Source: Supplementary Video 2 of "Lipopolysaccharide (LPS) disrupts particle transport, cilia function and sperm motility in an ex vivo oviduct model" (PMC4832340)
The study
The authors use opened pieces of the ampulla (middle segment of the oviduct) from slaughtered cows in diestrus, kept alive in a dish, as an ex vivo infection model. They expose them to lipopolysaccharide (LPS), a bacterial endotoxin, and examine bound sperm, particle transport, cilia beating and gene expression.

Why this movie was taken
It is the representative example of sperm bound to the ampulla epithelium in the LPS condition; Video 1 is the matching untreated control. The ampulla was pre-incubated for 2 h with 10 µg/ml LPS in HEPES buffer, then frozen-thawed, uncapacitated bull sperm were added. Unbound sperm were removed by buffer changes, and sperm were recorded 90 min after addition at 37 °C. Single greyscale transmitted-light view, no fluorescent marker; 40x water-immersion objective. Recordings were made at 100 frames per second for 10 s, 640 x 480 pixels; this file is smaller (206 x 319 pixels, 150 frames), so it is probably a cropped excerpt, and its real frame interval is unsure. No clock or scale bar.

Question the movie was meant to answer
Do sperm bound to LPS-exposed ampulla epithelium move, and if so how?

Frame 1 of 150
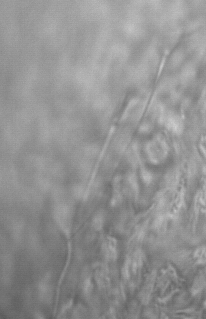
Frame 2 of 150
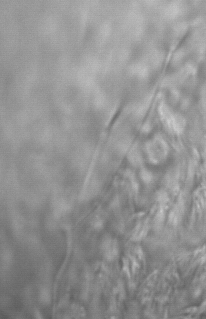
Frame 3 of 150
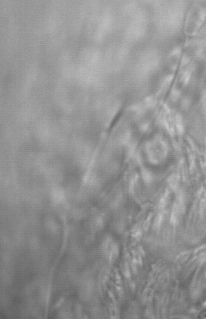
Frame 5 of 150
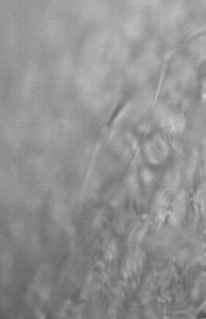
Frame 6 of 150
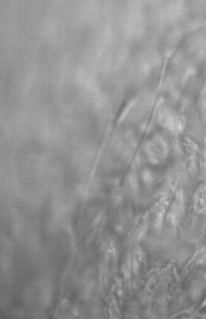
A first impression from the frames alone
Slow-forward, fast-back rhythm shared by a sperm and the cilia beneath it: possible ciliary drive. Seen: the neck creeps forward over several frames and drops back in one or two, about every 5.3 frames through the whole movie. The tissue end of the kymograph shows dark bars at about the same spacing, though these could partly be this sperm's own tail crossing the line. Known: a cilium has a fast effective stroke and a slower recovery stroke, so its cycle is asymmetric in time. Inference: a clock this steady and this asymmetric could come from cilia holding and tugging the cell, with its own flagellum adding little or being entrained. Apparent sperm motility on live epithelium would then partly measure ciliary beating, which matters when LPS effects are scored. A tethered flagellum beating with a roll remains a full alternative.

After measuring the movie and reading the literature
Bound sperm shuttles in step with nearby patch
One bull sperm stuck to cow oviduct tissue slid forward and snapped back about every 5.3 frames, out of step with the cilia under its tail but in step with one moving patch on the tissue side of its head, a match that could be ciliary pulling, the sperm's own beat, or chance.

What could not be tested comes first: no immotile bound sperm or arrested cilia are available, so nothing here shows what drives this sperm. A search for the same behaviour in other sperm gave no clean repeat.

What is seen is one bull sperm at the edge of an LPS-exposed oviduct fold whose head and midpiece slide along the sperm's axis. Neck tracking through 150 frames gave one steady rhythm, 0.1887 cycles per frame (5.3 frames), with about 25-28 pixels of travel. Folded on that rhythm, the neck dwells at the rear, accelerates forward and returns, within one frame in 27 of 30 resolved returns. The asymmetric rhythm is real, though its return is too fast for this file.

The claimed partner is wrong. The tuft under the tail, with the sperm masked out, beats at 0.2065 and slips 2.6 cycles against the neck. By the first reader's own criterion it is refuted.

A different patch keeps step: at the right edge, on the tissue side of the head, at 0.1904, slipping 0.1 cycle (phase locking 0.94). It was the only one of 129 moving blocks above 0.9 that was off the sperm's track. This would fit a head carried by its own ciliary patch. Four things weaken it. I found it by scanning, and 7 of 115 other blocks also have some distant partner above 0.9. Larger blocks over the patch have other dominant frequencies. Another sperm's head matches a blur over 150 pixels away at up to 0.89 (all). And the tail seems to bend slightly with the cycle.

Of three sperm in this movie, only this one has a clear off-track tissue partner. In control Video 1, the central sperm of three seemed to match tissue near its head (0.98), but clear of the head that tissue's main frequency is 0.341. So the lock is a single case. Ciliary carriage and an actively beating tethered flagellum are about equally likely, 40% each.

The cilia movies support a 100 fps time base, so the neck beats near 19 Hz (inference), within the paper's ciliary range.

The paper scores sperm as motile or immotile and measures cilia separately. Its nearest relative, PMC7536416, classes tail and head movement of bound bovine sperm, without sperm-cilia phase in the passages I read. What is left as new is one phase comparison and a modest caution: measure each bound sperm against the cilia at its head, in the original uncropped files.

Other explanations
R1 (about 40%, level with the best guess): the sperm is motile and tethered, beating and perhaps rolling by itself; the patch matches by chance or is shaken by the sperm. For: the same group describes active tails and, in hyperactivated bound sperm, a moving head; slight cycle-linked tail bending; the tuft under the tail has another frequency; 2 of 3 sperm here show no clean tissue lock and chance matches occur. Against: shuttle is mainly axial; the one locked patch lies on the head side.
R2 (about 10%): active flagellum and cilia entrain each other. For: the lock; hydrodynamic synchrony is known in Volvox (abstract only). Against: the nearer tuft is not entrained; a lock alone cannot show it.
R3 (about 7%): the patch is an optical effect or another sperm cut by the frame edge. For: cropped. Against: textured and away from the track.
R4 (about 3%): vibration, repeated frames or sampling. Against: neighbouring regions differ, 0.16-0.35; fixed feature is still. Aliasing of a faster beat is not strictly excluded.
First reader's version, drive by the tuft under the tail: rejected.

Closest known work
Nearest: PMC7536416 (opened at matched passages). Same group and preparation: bovine sperm bound to ampullar cilia classed agile, lagging, immotile or hyperactivated (moving head); CBF rises after binding. Left as new: a per-sperm frequency and phase comparison with named patches, in one sperm. That paper also says immotile sperm lie flat and stuck, which speaks against frequent passive shuttling.
PMC6659645 (opened at passages): motile/immotile counts in inflamed oviducts; no phase seen.
PMC10293210 (opened at passages): more than 90% of bound sperm attached only by the head; no beat coupling seen.
PMC4113993 (abstract only): Volvox flagella synchronise through fluid.
PMC9019019 (abstract only): hyperactivation frees pig sperm from immobilised glycans.

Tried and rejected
Lock to the tuft under the tail: rejected. Lock to tail-crossing region, left patch, sperm 2, sperm 3: PLV 0.67, 0.47, 0.37, 0.15. Other patches with middling values: cells at (121,197) 0.73, lower right 0.62, blurred left background 0.60. Same lock for the other sperm here: sperm 2's neck locks only to four blocks beside it that overlap or border its own head; its head gives no off-cell block above 0.76; sperm 3's neck locks to its own head region, and its head (0.86-0.89) to a distant blur and a block near its own tail. Clean repeat in control: not obtained. Rigid-tail test: averages too noisy; two-segment angles show a few degrees of bending with 7-11 usable frames per bin, so neither rigid nor active is shown. Vibration, repeated frames: not seen.

